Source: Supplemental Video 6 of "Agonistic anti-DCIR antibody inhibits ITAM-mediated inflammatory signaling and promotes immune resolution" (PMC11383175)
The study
The authors made antibodies against human DCIR, a receptor on myeloid cells such as neutrophils and monocytes, and tested agonistic and non-agonistic clones in human cells and in knock-in mice that express human DCIR.

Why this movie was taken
It is one of a set comparing an untreated mouse without colitis with mice given 3% dextran sodium sulfate (DSS) in drinking water for 7 days plus isotype control, agonistic clone 9D9 or non-agonistic clone 3F7. This one is the 3F7 mouse (10 mg/kg intraperitoneally on days 0 and 3), filmed on day 7 in the living, anaesthetised animal with a Cellvizio confocal laser endoscopy probe in the distal colon. Green is acriflavine, applied inside the colon, labelling the crypts; red is NE680, injected intravenously 4 h earlier, a neutrophil elastase probe used to report activated neutrophils. Overlap looks yellow. Single round field; scale bar 20 µm. No clock is printed and the frame interval is not stated.

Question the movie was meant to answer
What do the colon crypts look like in this mouse, and where and how much neutrophil elastase signal is there?

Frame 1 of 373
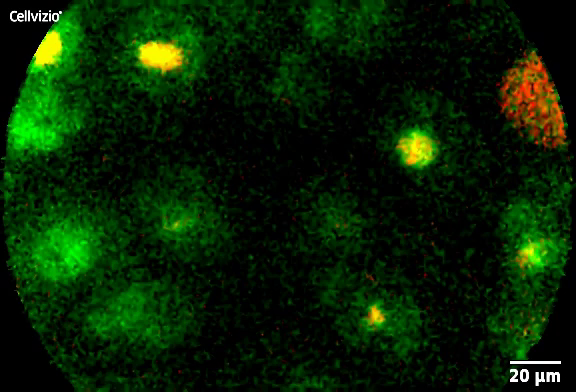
The distal colon lining is a sheet of epithelium folded into crypts, test-tube-shaped glands whose stem cells renew the absorptive and mucus-secreting cells that keep bacteria away from the lamina propria. DSS injures this barrier, and in DSS colitis generally, neutrophils leave the blood, enter the mucosa and may cross into crypt lumens, releasing elastase that can worsen damage. DCIR carries an inhibitory signalling motif that can restrain such myeloid cells. Because 3F7 binds DCIR without agonism, this mouse tests whether binding alone protects.

On day 7 the crypts are poorly defined: acriflavine marks hazy, unevenly spaced patches, tens of micrometres apart, with no crisp epithelial ring around a lumen. That fits epithelial damage, though dye access and focal depth could also blur them. Elastase signal is strong but focal. Several compact foci coincide with acriflavine, some centred within a hazy patch, as expected if neutrophils or their released enzyme have collected in crypt lumens. The largest foci exceed a single neutrophil (roughly 10 µm), so they are probably clusters or elastase-rich exudate. Bleed-through is an unlikely source of the overlap, because acriflavine almost as bright at the field's edge carries virtually no probe signal. One broad patch at the edge is instead mostly elastase probe.

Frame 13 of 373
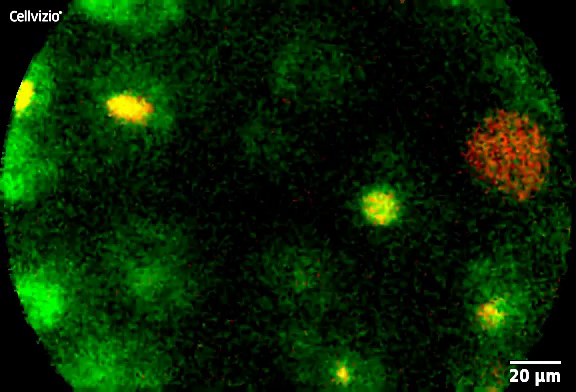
The elastase deposits hold their places within the mucosa. Every focus and its surrounding acriflavine haze shifts about 25 µm in the same direction, so the tissue is sliding under the probe, from gut or breathing movement or the operator's hand, and no neutrophil migration is visible. The elongated focus, about 18 by 11 µm, stays inside its hazy halo throughout, which supports material lodged in a crypt lumen, probably packed neutrophils or trapped enzyme.

The slide brings the broad elastase-rich patch fully into view as a rounded, sharply bounded body some 30–35 µm across, close to the width of a whole crypt and far larger than one neutrophil. It has no acriflavine-stained epithelial rim. It could be a crypt packed with inflammatory exudate, as in the crypt abscesses of DSS colitis, but autofluorescent luminal debris could look similar. One faint crypt loses its weak central overlap, more likely through a change in focal plane than clearance of elastase.

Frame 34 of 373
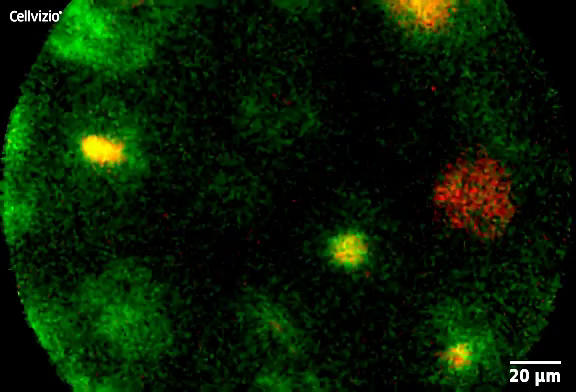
The inflamed mucosa keeps a patchy elastase burden, and no deposit visibly spreads, disperses or crawls. The tissue slides about another 20 µm under the probe, slowing toward the end, while spacings between deposits stay within about 1–2 µm. Endoscopes of this type record 9–50 frames per second [PMC5803490], so these 21 frames probably span at most two or three seconds. That is far too short to rule out neutrophil migration.

The slide exposes another elastase-rich deposit, nearly 30 µm across where visible. Its acriflavine is strongest in the part still being uncovered and fades toward the outline, so no stained epithelial rim is seen. It resembles a crypt filled by neutrophils or exudate mixed with stained material. The neighbouring acriflavine-poor body keeps its size and sharp outline; it could be a similar plug whose epithelium is lost or unreached by dye, though debris remains possible. One smaller focus sits off-centre in its haze, so it may lie in the crypt wall or lamina propria rather than the lumen. Other hazy crypts carry little elastase signal, so involvement varies from crypt to crypt.

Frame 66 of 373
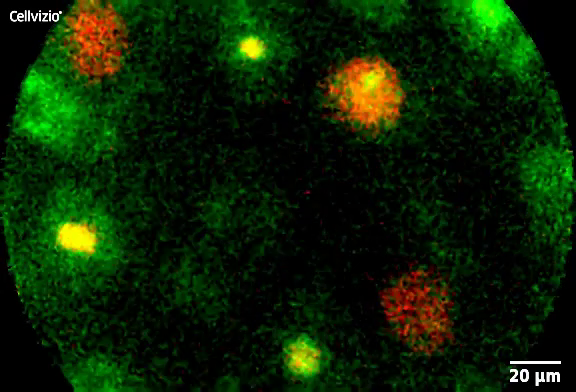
The mucosa holds several large elastase-rich collections, and they are carried and deformed with the tissue rather than migrating. Most of the 36–51 µm slide comes late. Spacings between deposits, steady earlier, now shrink by 4–10%, some of it before the fast slide begins, and the acriflavine-poor body narrows slightly, from about 31 to 28 µm. Probably the colon wall is being squeezed or sheared by contraction or the probe. A body deforming with its surroundings fits material held in the mucosa better than loose debris, though scanning during motion could also distort it.

The deposit that was partly hidden proves to be about 30 by 32 µm, with a compact acriflavine-rich core and little surrounding stain. Acriflavine binds nucleic acids, so the core may be packed or dying cells within exudate. A second acriflavine-poor body and another compact focus in a haze also enter the field, so neither type of deposit is isolated here. Nearby acriflavine-stained patches still carry almost no elastase signal.

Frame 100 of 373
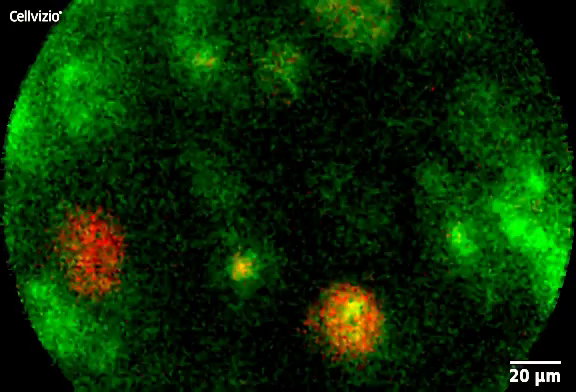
The inflamed mucosa keeps its uneven elastase burden while the tissue slides 80–90 µm under the probe, faster in the second half. The large deposits travel together, with spacings shortening by about 4% and a slight rotation, which fits continued shear of the colon wall and not neutrophil migration.

One compact focus loses about half its elastase probe signal and over a third of its acriflavine as it passes the middle of the field, is dimmest around frames 88–92, and has begun to recover by frame 100. Background acriflavine is also several-fold weaker in the middle than at the margin, so field position, perhaps with focus, explains this better than enzyme clearance and renewed release. The elongated focus, which stays near the margin, remains bright until it leaves view. The second acriflavine-poor body, now fully exposed, is about 25 by 36 µm, again crypt-sized.

Newly exposed mucosa has a broad, strongly acriflavine-stained band with almost no elastase signal, perhaps better-preserved epithelium or simply better dye access, though no clear crypt rings appear. Weaker mixed deposits enter from the opposite direction to the slide, so elastase-bearing sites continue beyond the first area.

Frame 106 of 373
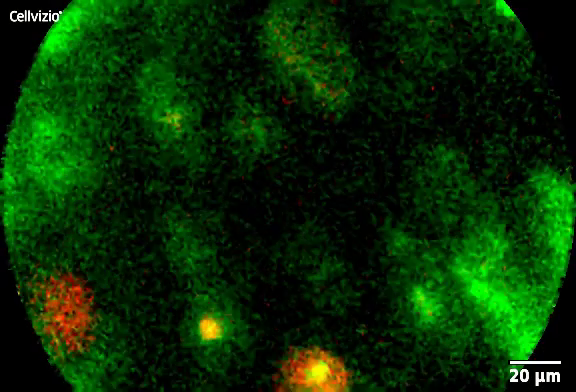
The mucosa keeps its unequal elastase burden from site to site, and its deposits ride with the tissue. They slide about 26–29 µm together at a fairly even pace, and spacings change by only a few percent, so the earlier shear has eased and no neutrophil migration is evident.

The compact focus, roughly 10 µm across, brightens by about 60% in elastase probe and 17% in acriflavine as it moves from the middle of the field back toward the margin. It only regains roughly the brightness it had before crossing the middle, so its changed position or focus is the likelier cause. The larger rise in probe means that new enzyme activity cannot be excluded from this alone. At this size it could be one neutrophil or a tight cluster, probably in a crypt lumen.

The slide now exposes a whole oval structure, about 27 by 45 µm, with diffuse acriflavine and only sparse elastase signal. It could be an obliquely cut crypt with mild involvement, though no lumen or epithelial ring is resolved. The strongly acriflavine-stained band still carries almost no elastase signal, which argues against bleed-through of acriflavine as the main source of the strong deposits.

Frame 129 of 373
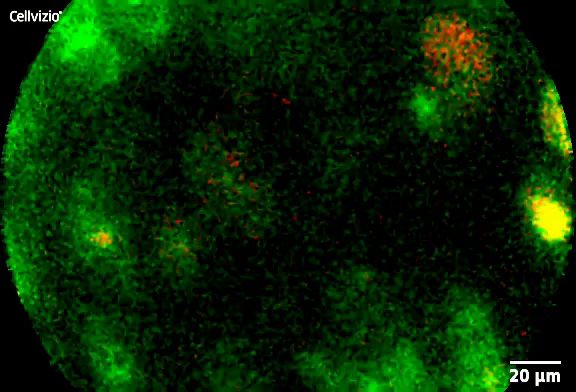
The inflamed mucosa reveals further elastase-rich sites as it slides about 55 µm under the probe, fast at first, nearly pausing, then speeding up again. Deposits keep roughly their relative positions, so the colon wall is moving and no neutrophil migration is visible.

A very bright deposit about 15 by 18 µm, strong in both elastase probe and acriflavine, enters with a narrow elastase-rich fringe. It is probably packed, partly dying neutrophils in a crypt. Another large elastase-rich body, about 25 by 28 µm, has a compact acriflavine-stained spot beside it, possibly surviving epithelium or shed cells. Acriflavine fades in this spot as it moves inward from the margin. The oval structure loses about a third of its acriflavine and nearly half of its already sparse elastase signal on the way to the dimmer middle of the field. Weak signal there therefore proves neither epithelial loss nor enzyme clearance.

A small elastase focus, roughly the size of one neutrophil, also appears in the acriflavine-rich tissue beside the broad band, so this region is not wholly spared.

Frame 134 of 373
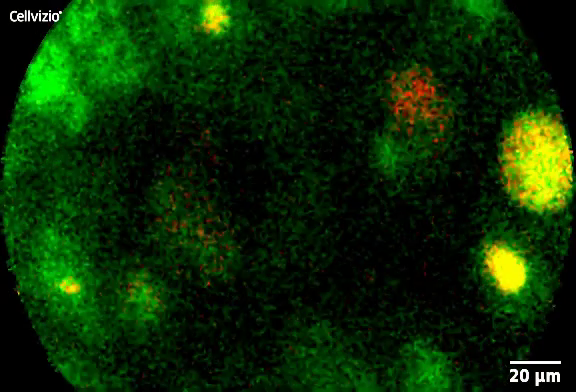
The inflamed mucosa holds a second, much larger collection close to the very bright deposit, so heavily involved sites cluster here. The larger body, about 28 by 40 µm and only marginally cut by the field's edge, contains elastase probe and acriflavine mixed throughout, with a margin richer in elastase signal. Its crypt-like size, smooth outline and lack of a visible epithelial ring fit a crypt packed with neutrophils and dying cells. A compact plug of stained luminal debris remains possible.

Another compact focus, roughly 11 by 14 µm and bright in both dyes, enters beside acriflavine-stained tissue; it may be one or a few neutrophils.

The tissue slides 23–26 µm, and its deposits keep their spacings within about 2%, so no neutrophil migration is visible. The acriflavine-poor body and its neighbouring spot both dim modestly as they move inward from the margin, more consistent with field position than clearance. The broad acriflavine-rich area still carries almost no elastase signal, so involvement remains uneven.

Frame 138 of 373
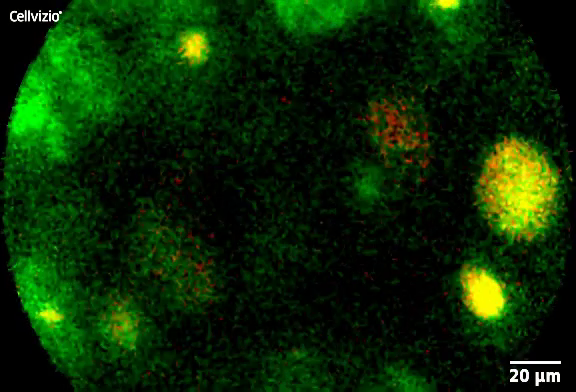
The inflamed mucosa keeps both kinds of site side by side: crypt-sized elastase collections and acriflavine-stained tissue nearly free of the enzyme. The large collection beside the very bright deposit is now wholly in view, a smooth oval about 31 by 40 µm, slightly larger than when its edge was cut. Both dyes remain mixed throughout it, with no stained epithelial ring. This still fits a crypt packed with neutrophils, dying cells and exudate, although individual cells are not resolved and a luminal plug remains possible. Its acriflavine falls slightly as it moves in from the margin while its elastase signal hardly changes, so nothing suggests clearance.

Tissue entering view includes a broad acriflavine-stained patch, about 36 µm across, with almost no elastase signal in the part exposed, and near it a very bright focus carrying both dyes, still cut by the field's edge. Involvement therefore continues to vary over tens of micrometres.

The deposits slide together by 12–15 µm and keep their spacings within about 4%, so no neutrophil migration is visible.

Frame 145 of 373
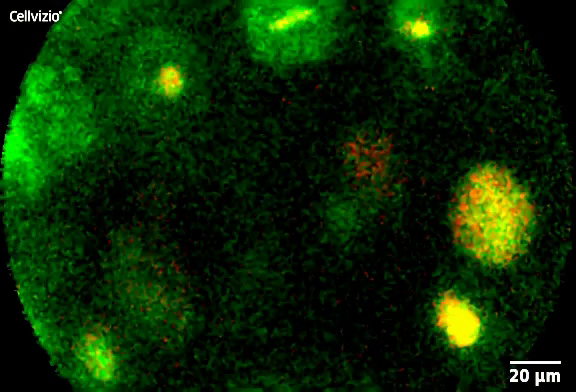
The mucosa now shows its most crypt-like structure yet. The broad acriflavine-stained patch, about 36 µm across and still cut by the field's edge, surrounds a narrow central streak roughly 19 by 5 µm carrying both dyes. This resembles a crypt whose epithelium encloses a slit-like lumen, with a little elastase, neutrophils or shed-cell debris inside, so the patch is not elastase-free at its centre. Bleed-through is unlikely to explain it, because tissue equally bright in acriflavine elsewhere in the field carries virtually no probe signal. A neighbouring focus, about 10 µm across, is now whole and also sits in an acriflavine haze, probably as luminal material. These modest central deposits contrast with the large collections that lack a visible epithelial surround.

The tissue slides about 15–16 µm, with spacings kept within about 2%, so no neutrophil migration is visible. One weak mixed deposit brightens, most clearly in acriflavine, as it nears the margin, while the acriflavine-poor body and its neighbouring spot dim as they move toward the middle. These opposite changes fit field position rather than enzyme release or clearance.

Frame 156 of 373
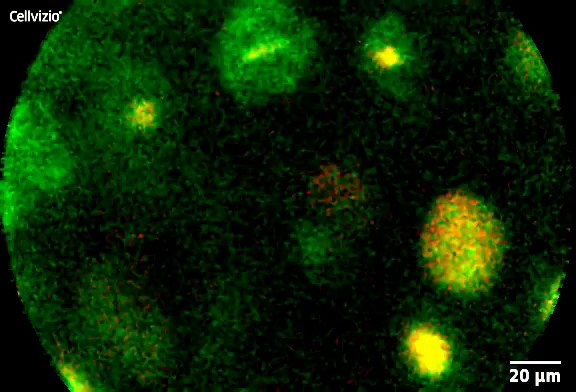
The mucosa now shows what is probably a whole crypt in cross-section, close to the heavily loaded sites. The acriflavine-stained patch with the slit is almost entirely in view, roughly 37 by 40 µm, and its narrow streak lies at the centre. That strengthens the reading of epithelium around a collapsed lumen, although cell borders remain unresolved. The streak has lost over 40% of its elastase signal and about a tenth of its acriflavine as it moves inward, yet its elastase still stands far above the surrounding epithelium. The lumen therefore seems to hold a little enzyme along with pooled dye. The large oval collection, similar in size, instead carries elastase throughout, as expected if exudate fills the crypt. Comparable size alone cannot exclude a luminal plug.

The tissue slides about 15–18 µm at a fairly steady pace, with spacings kept within about 4%, so no neutrophil migration is visible. The compact focus across from the slit crypt fades in both dyes at an unchanged distance from the field's centre, probably through a focus shift. Two partly hidden deposits enter, one with sparse elastase and one brighter in both dyes, extending the patchy involvement.

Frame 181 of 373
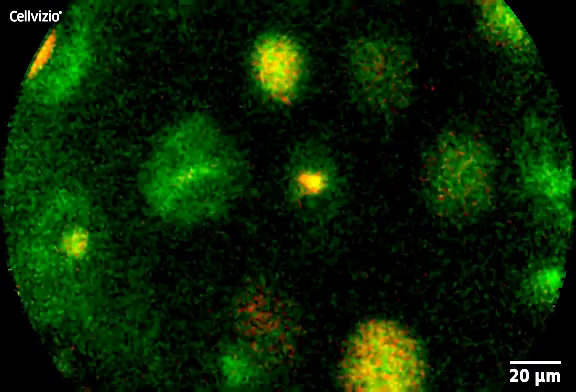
The mucosa shows a graded elastase burden from crypt to crypt, rather than simply full or spared ones. Crypt-sized bodies now fully in view include one about 27 by 34 µm with acriflavine throughout and only sparse elastase. Close by is a compact body, about 19 by 26 µm, strong in both dyes and probably packed with neutrophils or exudate; it dims as it moves in from the margin, as other deposits do.

The slit crypt, about 40 µm across, keeps its acriflavine-stained surround. Its central streak now looks mostly acriflavine, but a weak elastase line persists about tenfold above the surround. This favours dye pooled in a collapsed lumen with a little elastase. Its neighbouring compact focus stays elastase-rich, even brightening slightly, while its acriflavine thins, so enzyme signal is not falling everywhere.

The tissue slides about 57 µm, more than half of it in the last third of the interval, and spacings hold within about 4%, so no neutrophil migration is visible. An elastase-rich deposit emerging beside acriflavine-rich tissue extends the patchy involvement.

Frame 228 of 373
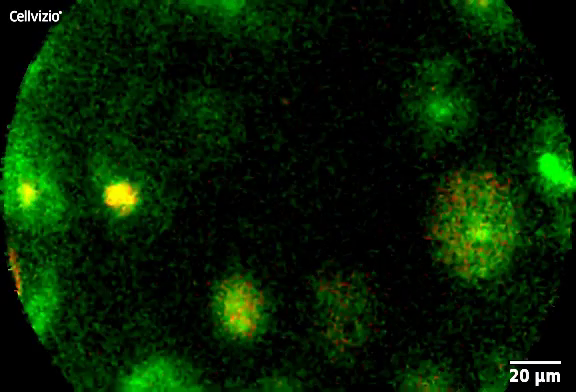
The inflamed mucosa keeps its graded elastase burden as a slide of about 95 µm, slow at first and then faster, brings a new set of sites under the probe. The compact body and its sparsely loaded neighbour stay about 40 µm apart, so no neutrophil migration is visible. The compact body loses more than half of its elastase signal on the way to the middle of the field, is dimmest around frame 202, then begins to recover at nearly constant size. This repeats the pattern seen in other deposits crossing the field and does not indicate enzyme clearance.

A crypt-sized body, about 32 by 44 µm and now whole, holds scattered elastase throughout and an acriflavine-rich spot inside it, perhaps a lumen with diffuse exudate or infiltrate around it. A very bright 13 µm focus, strong in both dyes within a faint haze, is probably a tight neutrophil cluster in a lumen. Across the field, intensely acriflavine-stained material carries virtually no elastase signal, which further weakens bleed-through as the source of overlap. The slit crypt stays mostly acriflavine-stained until it is cut by the field's edge.

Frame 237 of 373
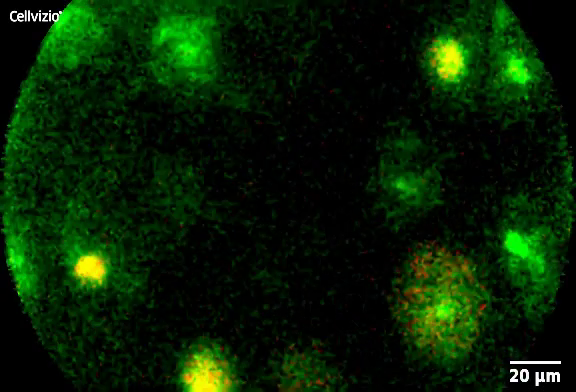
The mucosa again places elastase-loaded and elastase-poor crypts side by side. A newly exposed compact deposit, about 14 by 18 µm and strong in both dyes, is probably packed neutrophils or exudate. Only about 27 µm away, a bright acriflavine spot within a haze shows almost no elastase. The intensely acriflavine-stained material seen earlier is now whole and also lies inside a haze, so it is probably dye or shed cells in a crypt lumen. Dye can therefore concentrate in a crypt without an elastase signal.

The compact body beside the sparsely loaded crypt brightens in both dyes as it nears the field's edge. It dimmed on its way to the middle, so this recovery ties its brightness to field position, perhaps with focus, rather than to enzyme clearance and renewed release. The large body keeps its scattered elastase around the acriflavine-rich spot.

The tissue slides 31–33 µm at an even pace, with the spacing across the field held within about 1%, so no neutrophil migration is visible.

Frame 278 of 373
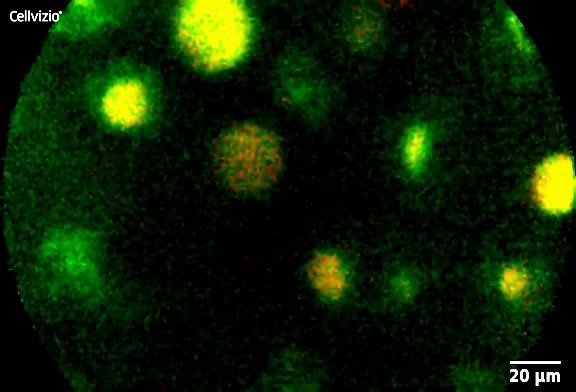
The inflamed mucosa now shows its densest cluster of elastase-loaded sites, as a slide of about 95 µm, fastest in the first third, brings new crypts under the probe. Two very bright bodies, strong in both dyes and still cut by the field's edge (about 29 µm and 23 µm across), are probably crypts packed with neutrophils and dying cells. An 18 µm deposit sits within an acriflavine halo, as expected for a plug inside surviving epithelium. Nearby, a smooth 26 µm body has relatively little acriflavine, perhaps exudate the dye barely penetrated. Patches with little elastase persist among them.

The earlier compact deposit loses over 40% of its acriflavine but only about a fifth of its elastase signal, so its enzyme signal does not depend on dye bleed-through. Several deposits dim as they approach the field's centre, so brightness ranks burden poorly between sites seen at different places.

Spacings hold within about 2 µm, so no neutrophil migration is visible.

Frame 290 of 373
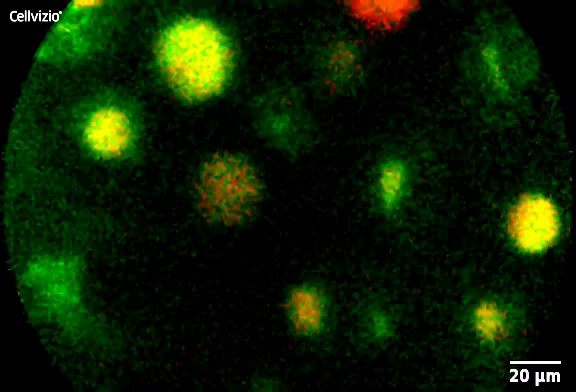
The inflamed mucosa now shows elastase-loaded, dye-mixed and nearly unloaded crypts within one neighbourhood. An elastase-rich body about 29 µm across enters with almost no acriflavine, far stronger in probe than the 26 µm body, so acriflavine bleed-through cannot explain it. It is probably dense exudate in a crypt the topical dye did not reach, though autofluorescent debris remains possible.

The two very bright bodies are now whole, about 30 by 34 µm and 20 by 24 µm. Both fit crypts packed with neutrophils and dying cells, but no epithelial ring or individual cells are resolved. They dim modestly as they move inward, as expected from the position effect. Near them, an acriflavine-stained patch about 32 µm across reveals a narrow central streak with little elastase, probably a second crypt with a collapsed, lightly affected lumen.

The tissue slides 13–18 µm, slightly faster late, with spacings held within about 2%, so no neutrophil migration is visible.

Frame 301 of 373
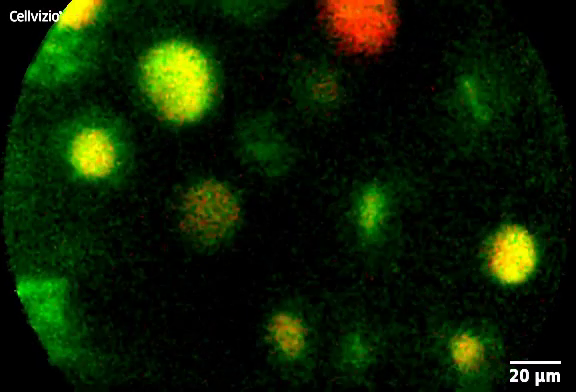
The mucosa keeps its mix of loaded and nearly unloaded crypts, with no visible sign of enzyme release or clearance. The elastase-rich, acriflavine-poor body is now about 31 µm across and still cut by the field's edge. Newly exposed parts are as poor in acriflavine as the rest, so the topical dye probably fails to enter the whole plug, not just one side; autofluorescent debris is still possible.

The slit crypt's streak now looks almost purely acriflavine and thinner, and its surround has faded, though a trace of elastase signal remains. This repeats the first slit crypt and supports dye in a collapsed lumen with little elastase. A small elongated deposit inward of it loses about 40% of its elastase signal but only a tenth of its acriflavine as it moves toward the field's middle; weak probe signal probably sinks toward the detection limit there. Another deposit bright in both dyes enters beside acriflavine-stained tissue.

The tissue slides 10–15 µm with slight rotation, and spacings hold within about 2%, so no neutrophil migration is visible.

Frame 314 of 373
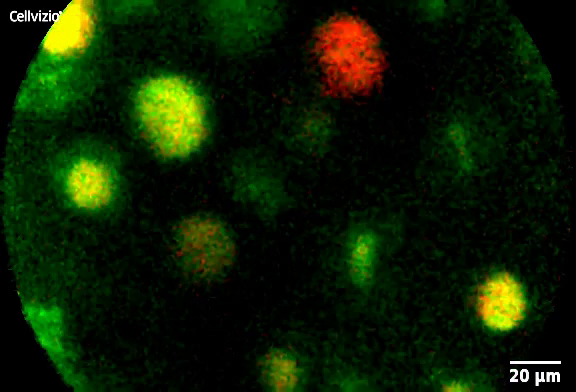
The mucosa now shows its elastase-rich, acriflavine-poor body whole: a smooth oval about 29 by 33 µm, crypt-sized and without an acriflavine-stained rim on any side. The body itself carries only faint acriflavine, and any epithelium around it is either lost or not reached by the topical dye. Dense exudate sealing the crypt mouth could explain this, though autofluorescent debris remains possible. By contrast, the 18 µm deposit keeps its acriflavine halo, still fitting a plug inside surviving epithelium.

At the field's edge, more of the very bright deposit strong in both dyes is exposed beside acriflavine-stained tissue, probably another packed crypt, while a hazy patch carrying almost no elastase enters between it and the acriflavine-poor body. Burden thus still varies between neighbours. The large mixed-dye body and the slit crypt dim further as they move, probably from focus or field position rather than clearance.

The tissue slides 12–20 µm, faster in the second half, and rotates about 2°; spacings hold within a few percent, so no neutrophil migration is visible.

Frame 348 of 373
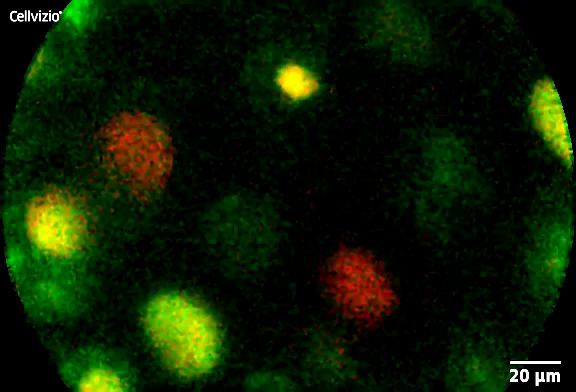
The mucosa reveals a second elastase-rich, acriflavine-poor body here, so the first was no isolated object. It is a rounded, crypt-sized mass about 28 by 31 µm, with slightly more acriflavine than its neighbour and no stained rim. Repetition at crypt scale favours exudate-filled crypts over chance debris, without excluding it.

The very bright deposit is now whole, about 24 by 26 µm, with both dyes in its core and an elastase-rich fringe facing the new body. Sparse probe signal beyond the fringe may be enzyme or neutrophils outside the plug, or out-of-focus light. The adjoining acriflavine-stained patch has a central spot with almost no elastase, so loaded and spared crypts still abut. A 15 µm focus bright in both dyes also enters, probably a neutrophil cluster.

The first acriflavine-poor body dims at constant size, probably from focus or field position. The tissue slides 80–90 µm, fastest midway, and rotates about 3°. Spacings shorten by about 3–6%, a mild compression of the wall, and no neutrophil migration is visible.

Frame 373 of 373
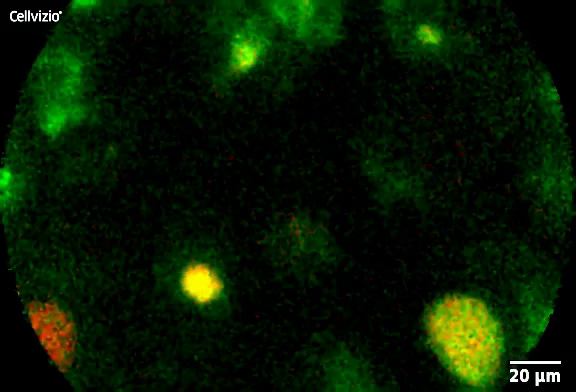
The inflamed mucosa ends as it began, with elastase-loaded and nearly unloaded crypts side by side and no visible neutrophil migration. The tissue slides about 87 µm, slowly at first, fastest past midway and slower at the end, with measured spacings held within about 1–2%.

The large edge deposit is now whole, a smooth oval about 28 by 37 µm with both dyes throughout. Its acriflavine fades relative to elastase as it moves inward, so the enzyme signal is not just dye bleed-through; it is probably another packed crypt. The 15 µm focus dims near the field's centre and brightens again beyond it, supporting a position effect rather than clearance and renewed release.

Newly exposed tissue is mostly acriflavine-stained with little elastase, apart from small mixed foci, perhaps luminal neutrophils. Overall, crypts remain poorly defined and crypt-sized elastase deposits persist despite 3F7, but judging whether it changed their burden requires the comparison mice.

